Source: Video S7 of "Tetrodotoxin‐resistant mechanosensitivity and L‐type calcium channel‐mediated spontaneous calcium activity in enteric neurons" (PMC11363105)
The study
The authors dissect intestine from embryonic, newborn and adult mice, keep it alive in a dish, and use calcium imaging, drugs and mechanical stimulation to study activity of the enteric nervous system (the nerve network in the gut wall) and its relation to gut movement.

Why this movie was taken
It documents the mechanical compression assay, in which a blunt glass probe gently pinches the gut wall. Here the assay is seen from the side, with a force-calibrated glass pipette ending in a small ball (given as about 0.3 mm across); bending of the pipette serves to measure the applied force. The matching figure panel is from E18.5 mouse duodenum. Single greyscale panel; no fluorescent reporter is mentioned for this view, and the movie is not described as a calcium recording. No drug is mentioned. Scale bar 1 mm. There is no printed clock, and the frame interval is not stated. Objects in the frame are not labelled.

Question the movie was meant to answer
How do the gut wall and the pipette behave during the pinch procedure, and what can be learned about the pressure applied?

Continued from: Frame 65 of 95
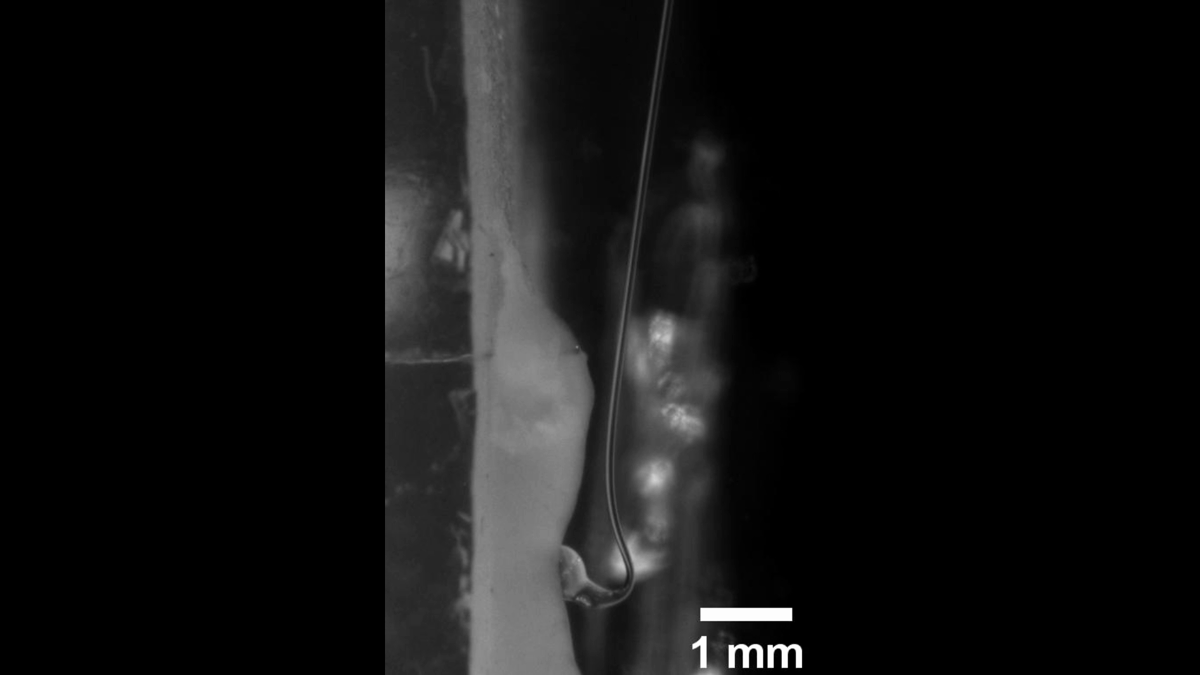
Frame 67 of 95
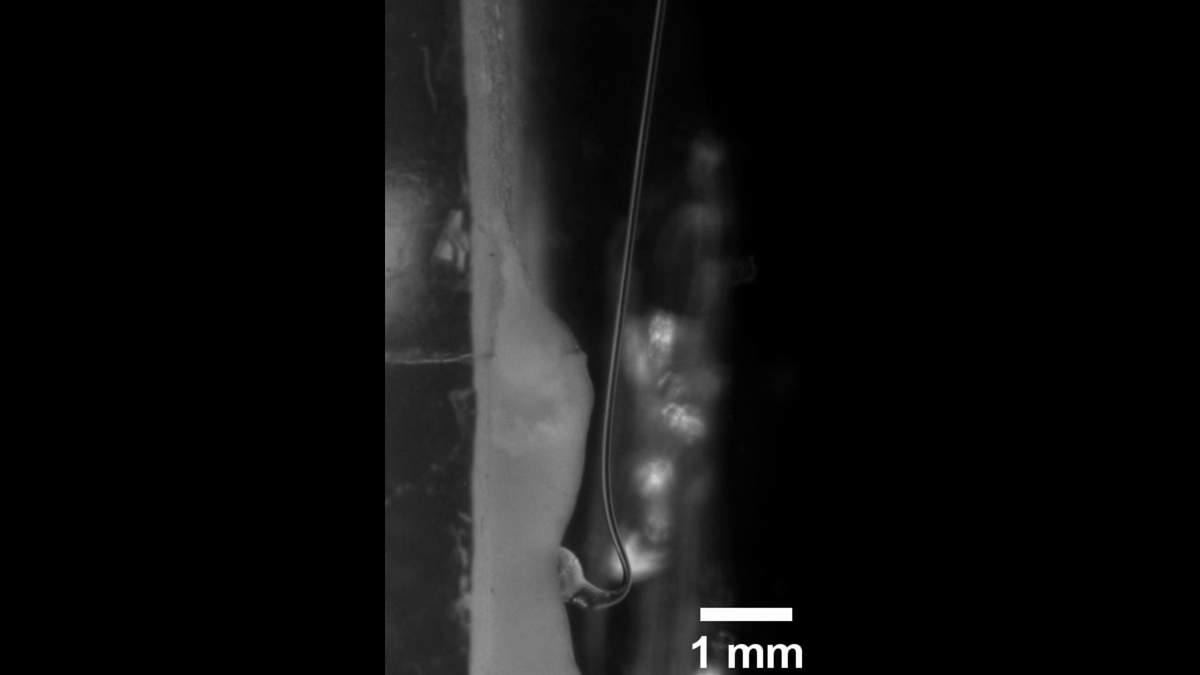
The gut wall is still yielding passively, and its resistance keeps creeping up. Marks in the ball advance about 0.03 mm and the serosal edge about 0.02 mm or less, while the upper shaft moves about 0.07 mm in two nearly even steps. The shaft thus gains roughly 1.4 units of lead per unit of ball travel, against about one in the last interval, although movements this small are hard to measure. The summed lead is now about 0.31 mm. The movement shrinks down the shaft, and the lower bend advances about as far as the ball, so the long shaft is flexing while the hooked tip acts as a nearly rigid arm.

A strong contraction of the circular muscle under the ball would probably push it back or abruptly change its advance. Neither occurs, although weak tone could hide within this resistance. The far side is fixed and the wall toward the pin hardly changes over this short interval, so no contraction has spread visibly from the pinch. The ball again drifts slightly away from the pin, leaving shear or tip rotation likely.

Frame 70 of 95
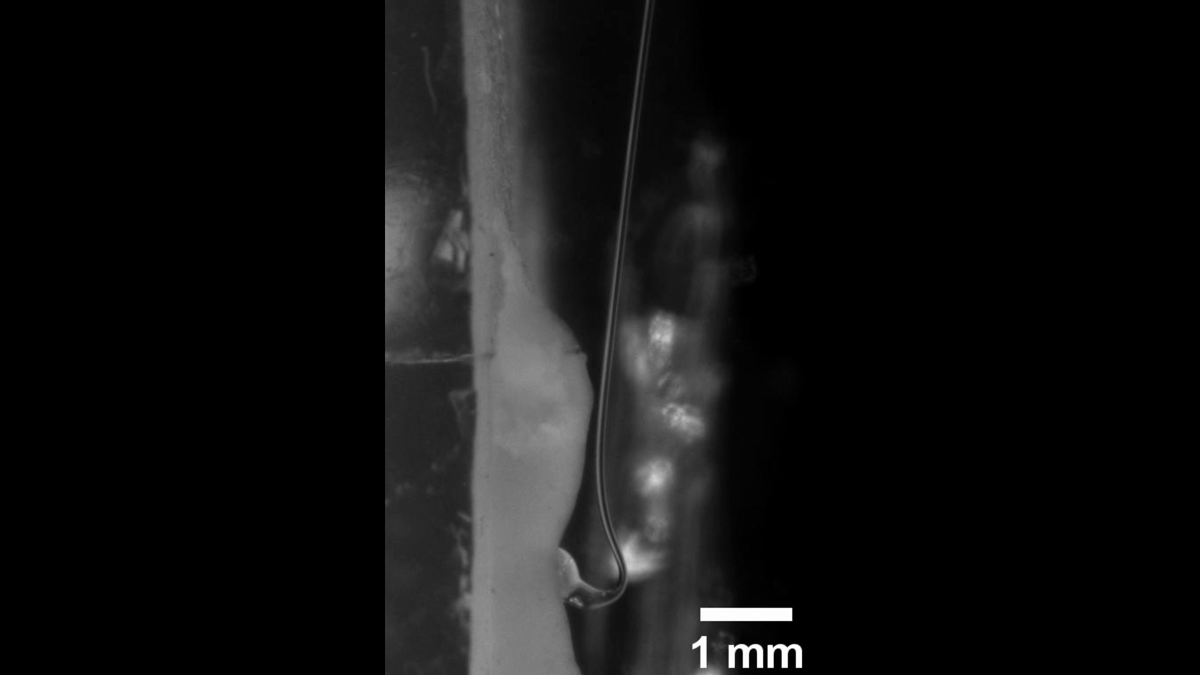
The gut wall is resisting further compression more strongly, though its shape still changes only passively. Marks in the ball advance about 0.04 mm and the serosal edge only about 0.01 to 0.02 mm, so more glass disappears behind the wall. Ball travel since contact is about 0.65 mm, half the tube's width if the ball is not slipping.

The upper shaft advances about 0.13 mm, gaining about 2 units of lead per unit of ball travel, against 1 to 1.5 just before. Although such small movements are hard to measure, this suggests that the tissue is stiffening, probably as the already opposed walls are compacted. The summed lead reaches about 0.4 mm. Drift along the gut is not measurable now, so continuing slip is less likely.

The shaft is also within less than 0.1 mm of the wall nearer the pin, still across an open gap; contact there would confound the force reading. That wall's outline is steady over this interval, while the pale patch near the bulge keeps creeping toward the probe side, so tissue is still being displaced but no contraction has visibly spread.

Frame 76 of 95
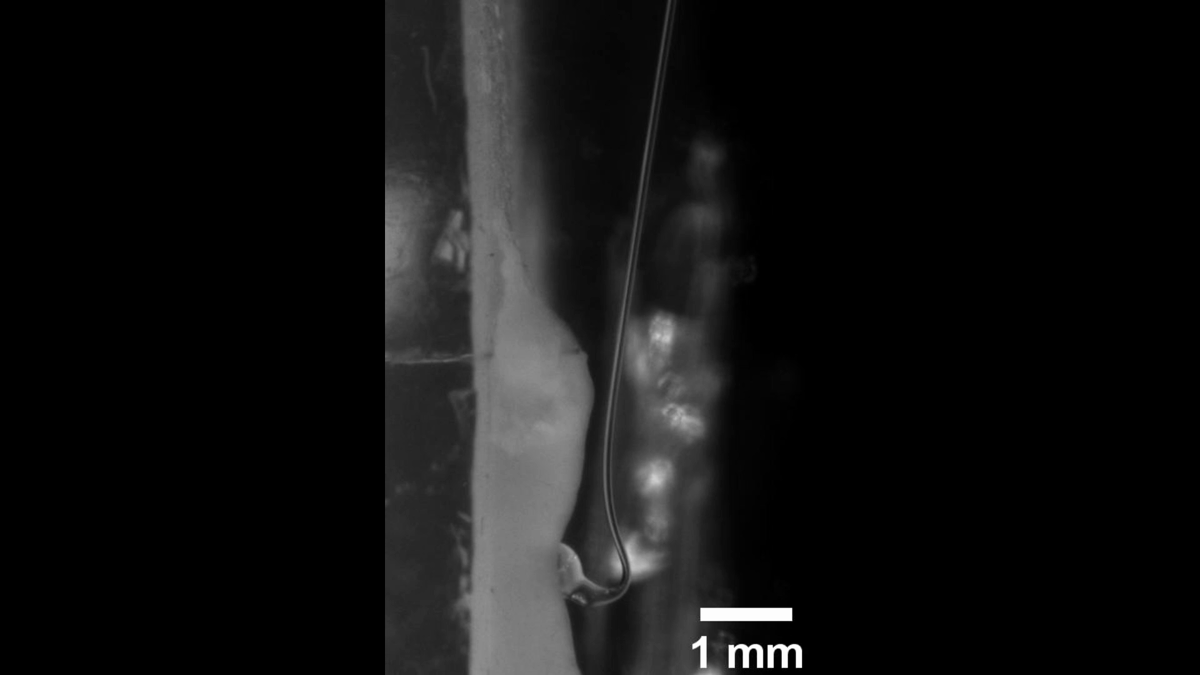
The pinch has passed its peak and the gut is being unloaded, with the tissue still deeply indented. The shaft advances a last 0.03 to 0.04 mm, pauses briefly with its lead at about 0.42 mm, then withdraws steadily. Its upper part ends about 0.23 mm back from the previous frame, while the ball retreats only about 0.03 to 0.04 mm and the serosal edge about 0.01 to 0.02 mm. The withdrawal is therefore mostly the shaft unbending, and its lead falls to about 0.2 mm.

At the same ball depth during loading, the lead was about 0.33 mm. The tissue thus pushes back less on release, by far more than measurement error, probably because its matrix and fluid relaxed or shifted under load.

The ball moves about 0.03 mm toward the pin, partly reversing its earlier drift. That suggests elastic shear recovering, or rotation of the hooked tip. The shaft came to within about 0.04 mm of the neighbouring wall at peak, but a thin gap stayed visible, so contact that would spoil the force reading is not seen. No constriction ring appears.

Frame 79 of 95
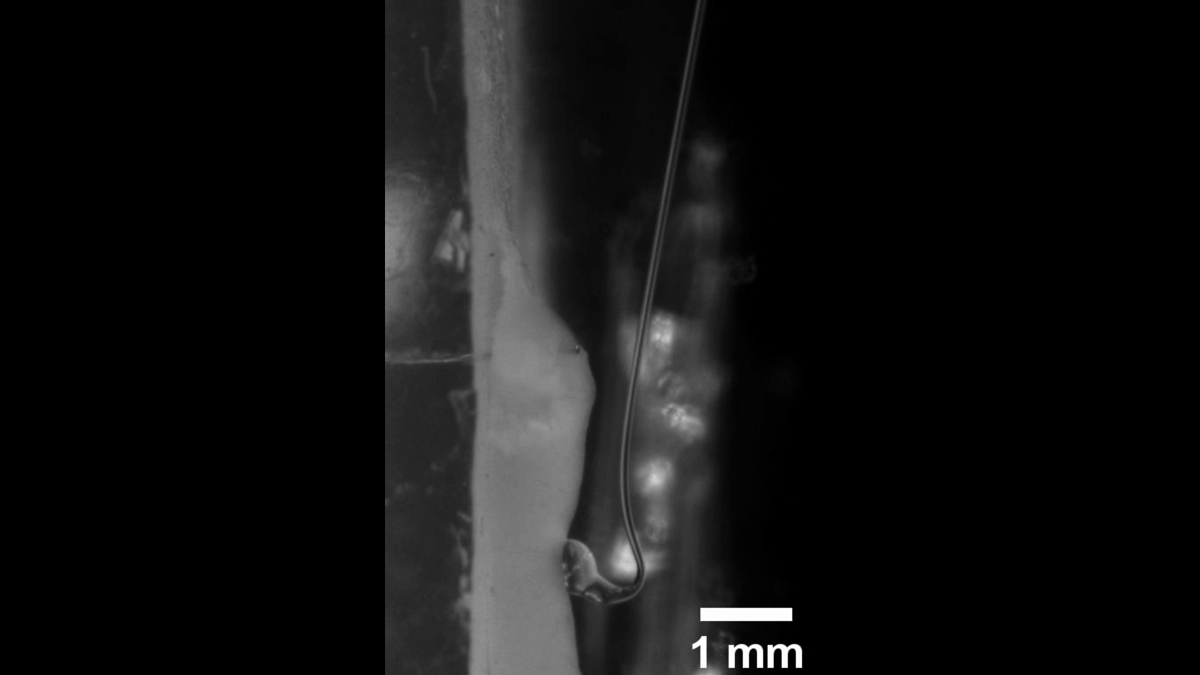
The gut wall is springing back as the load comes off, though it remains indented. Marks in the ball retreat about 0.15 mm and the serosal edge about 0.06 mm, so tissue that had folded over the glass is unwrapping and exposing more of the ball. This supports the earlier view that the visible edge understated the dent.

The upper shaft withdraws about 0.32 mm, so its lead falls from about 0.2 to 0.03 to 0.06 mm. At the same depth during loading, roughly 0.47 mm past contact, the lead was about 0.17 mm. This gap, again well beyond measurement error, strengthens the case for viscoelastic loss, probably from fluid shifted within the wall and lumen and from matrix relaxation.

The ball moves another 0.03 mm toward the pin, again fitting shear recovery or tip rotation. The shaft is now well clear of the neighbouring wall. The pale patch near the bulge shifts back about 0.06 mm, to nearly where it lay before the push, and the wall between dent and bulge sinks by about 0.01 mm, so contents pushed toward the pin are probably flowing back. Release has evoked no visible contraction so far.

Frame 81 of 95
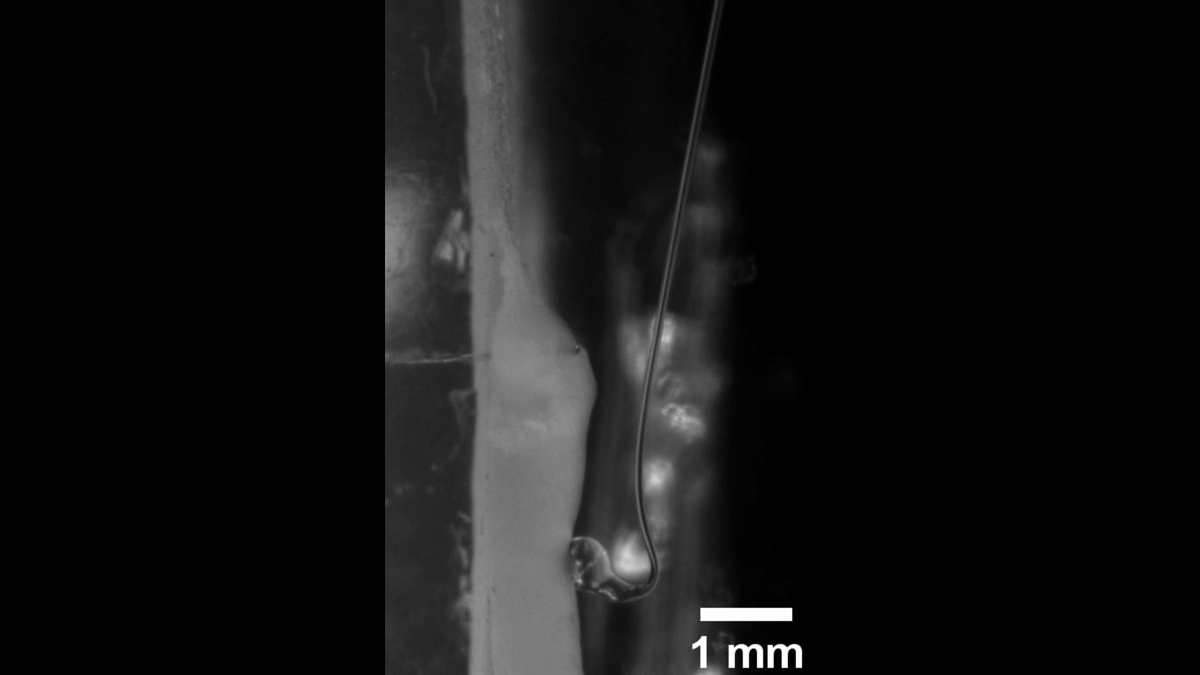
The gut wall continues to rebound, now pushing back with no measurable force. Marks in the ball retreat about 0.15 mm and the serosal edge about 0.05 to 0.08 mm, with a smaller recovery on either side. The tissue therefore uncovers most of the glass, although a shallow, broad dent remains.

The upper shaft withdraws about 0.2 mm, so its lead falls to about zero within error. At the same depth during loading, near 0.3 mm past contact, the lead was about 0.06 to 0.08 mm. A dent that persists at nearly zero force again fits viscoelastic lag: the wall is probably recovering elastically, while displaced fluid and matrix return more slowly than the probe withdraws. Weak local muscle shortening could also slow recovery and cannot be excluded.

The ball moves another 0.02 to 0.03 mm toward the pin, consistent with shear release or tip rotation. Neighbouring gut shows no constriction ring or travelling contraction, and the bulge near the pin is also moving back out.

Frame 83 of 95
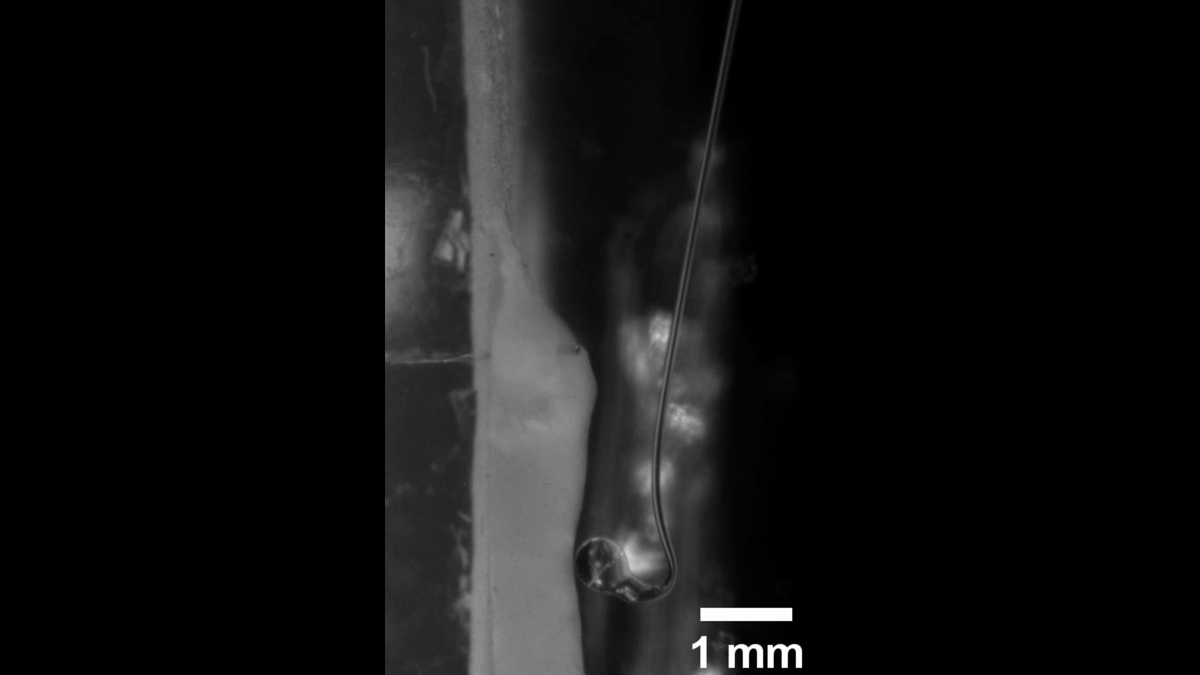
The gut wall lets go of the probe, yet it has not fully regained its shape. The ball retreats about 0.2 mm, and its whole round front is now exposed, either just touching the wall or separated by a hair's breadth.

The release has a brief sticky phase. Halfway through, with the ball still partly covered, the wall beyond it, on the side away from the pin, stands 0.02 to 0.03 mm further out, and the ball lags the upper shaft very slightly, as if held back. One frame later the ball jumps free, slightly outrunning the shaft, while that wall drops back by 0.005 to 0.02 mm. Serosa or its fluid film was probably clinging weakly to the glass; the pull is near measurement error, so it marks adhesion rather than measures it.

The shaft's lead is again zero, and the pipette is carried as a unit.

A broad dent about 0.1 mm deep remains without measurable support, strengthening the case for slow viscoelastic recovery, probably as fluid and matrix return. Local circular-muscle shortening could look similar, because the far side rests on the base; whether the dent fills or deepens will help separate them. Drift toward the pin has stopped, and no contraction travels along the neighbouring gut.

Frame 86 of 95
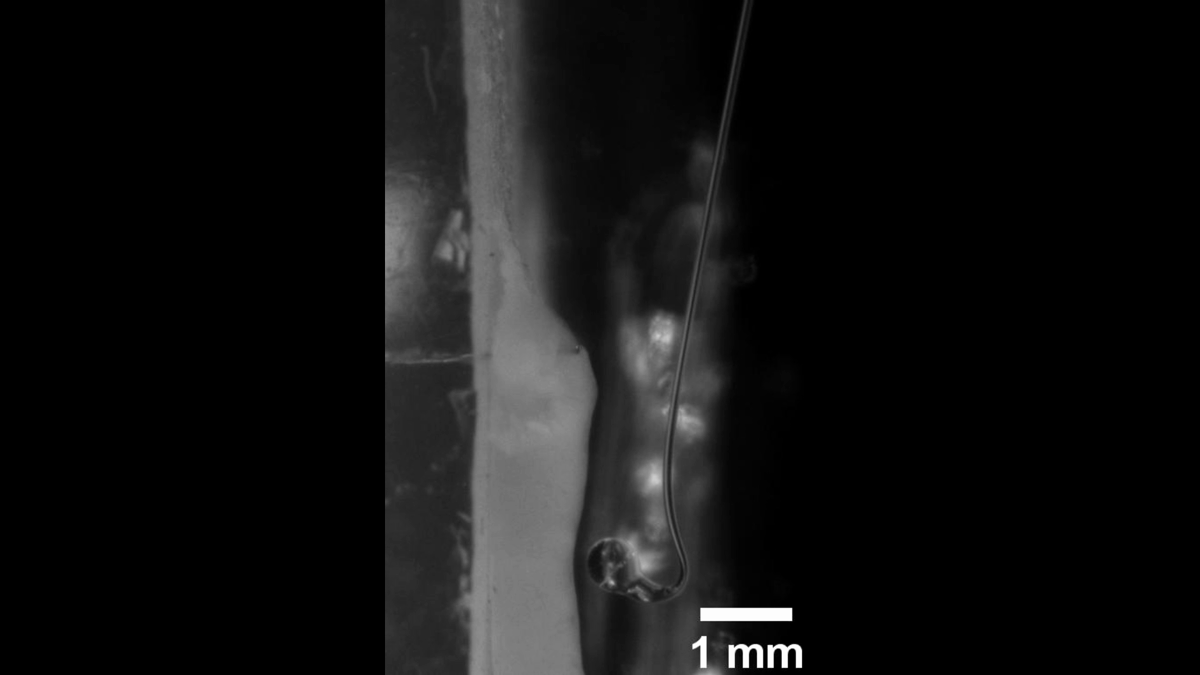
The gut wall is now free of the probe but keeps its dent, so the indentation is held by the tissue itself. The ball withdraws about 0.13 mm, more slowly at the end, and clears the wall by roughly 0.12 mm, while the serosal edge facing it shifts by no more than about 0.01 mm. The broad dent, about 0.1 mm deep, neither fills nor deepens measurably at its centre.

On the side away from the pin the wall settles inward by a further 0.01 to 0.02 mm, back to about where it lay before the ball tugged on it. This is probably relaxation after that tug, although slight local shortening would look the same. On the pin side the flank rises by about 0.01 mm.

Most of the rebound therefore came during unloading, leaving a slow residual. Luminal fluid and mucosa pushed aside by the pinch probably refill the site slowly, and the matrix may have crept. A sustained local shortening of circular muscle could hold the same shape, so the test I proposed is still undecided. Nothing spreads along the neighbouring gut.

The upper shaft moves about 0.13 mm, matching the ball. The pipette has thus returned to its unloaded shape, supporting the zero-force baseline.

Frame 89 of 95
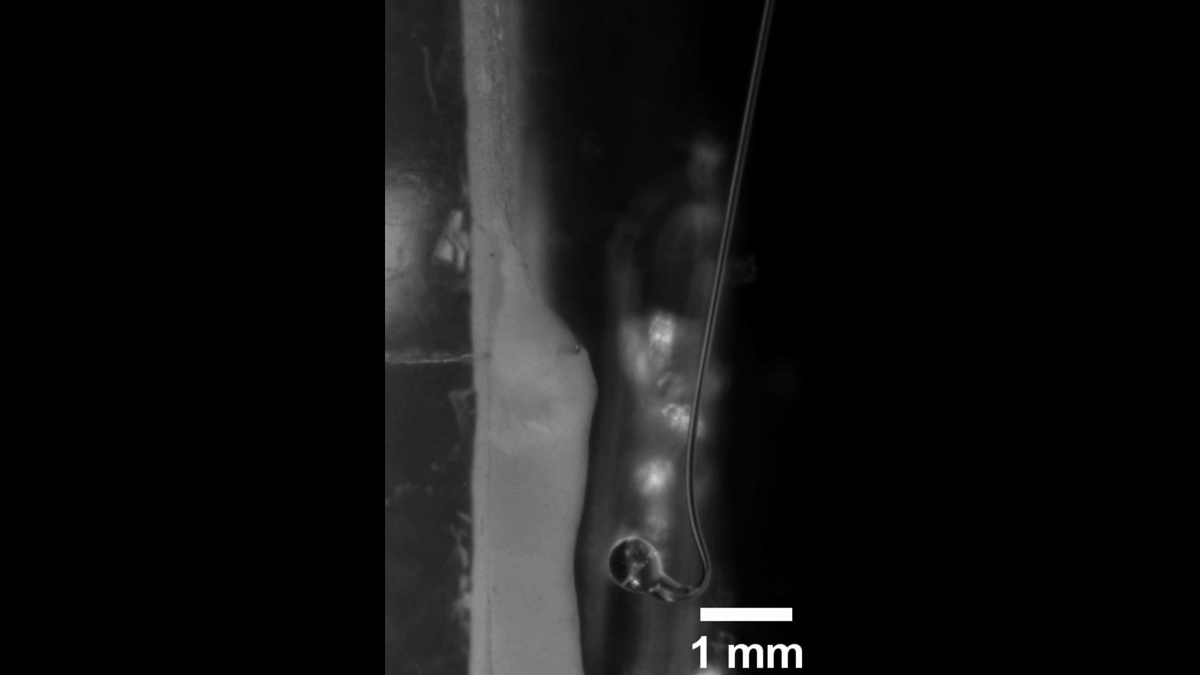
The gut holds the dent left by the pinch while the probe simply leaves, so this short stretch shows neither recovery nor a further active response. The serosal edge at the pinch site shifts by no more than measurement error, and the broad indentation stays about 0.1 mm deep. The ball withdraws about 0.25 mm, slowly at first and then faster, opening a gap of about 0.4 mm. The upper shaft keeps pace, so it carries no measurable load.

Without any probe force, a dent this stable points to slow refilling of displaced mucosa and fluid, or to creep of the matrix. A steady local hold by circular muscle would look the same, but a growing contraction is becoming less likely, because the site does not narrow and nothing spreads toward the pin. The frame interval is unknown, so a slow response may still come.

The wall was smooth before contact, so a recent pinch here before the approach now looks unlikely. A repeat pinch now would begin on an already thinned tube.

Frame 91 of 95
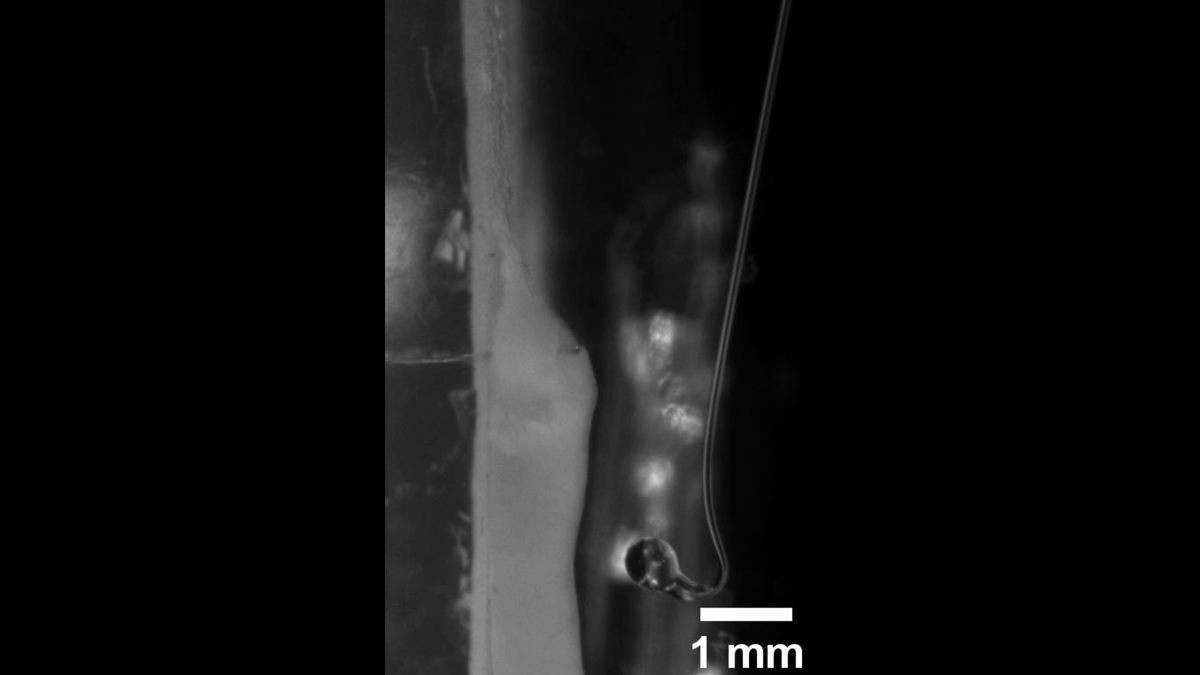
The gut still holds its dent, with no measurable filling or deepening. The serosal edge at the pinch site keeps the same shallow curve, about 0.1 mm deep, and the wall toward the pin keeps its contour. The local tissue is therefore either recovering too slowly to see here, because displaced mucosa and fluid return slowly or the matrix has crept, or being held by steady circular-muscle tone. An unchanging shape cannot separate these, but it again shows no progressive contraction after release.

The ball withdraws a further 0.17 mm or so, widening its clearance to about 0.55 mm, and the upper shaft moves by a similar distance with its curve unchanged. The pipette remains unloaded, so no outside force is shaping the wall. The bright patch beside the ball is most likely background reflection being uncovered, not a strand of tissue tethering gut to glass. Enteric neuronal activity remains untested.

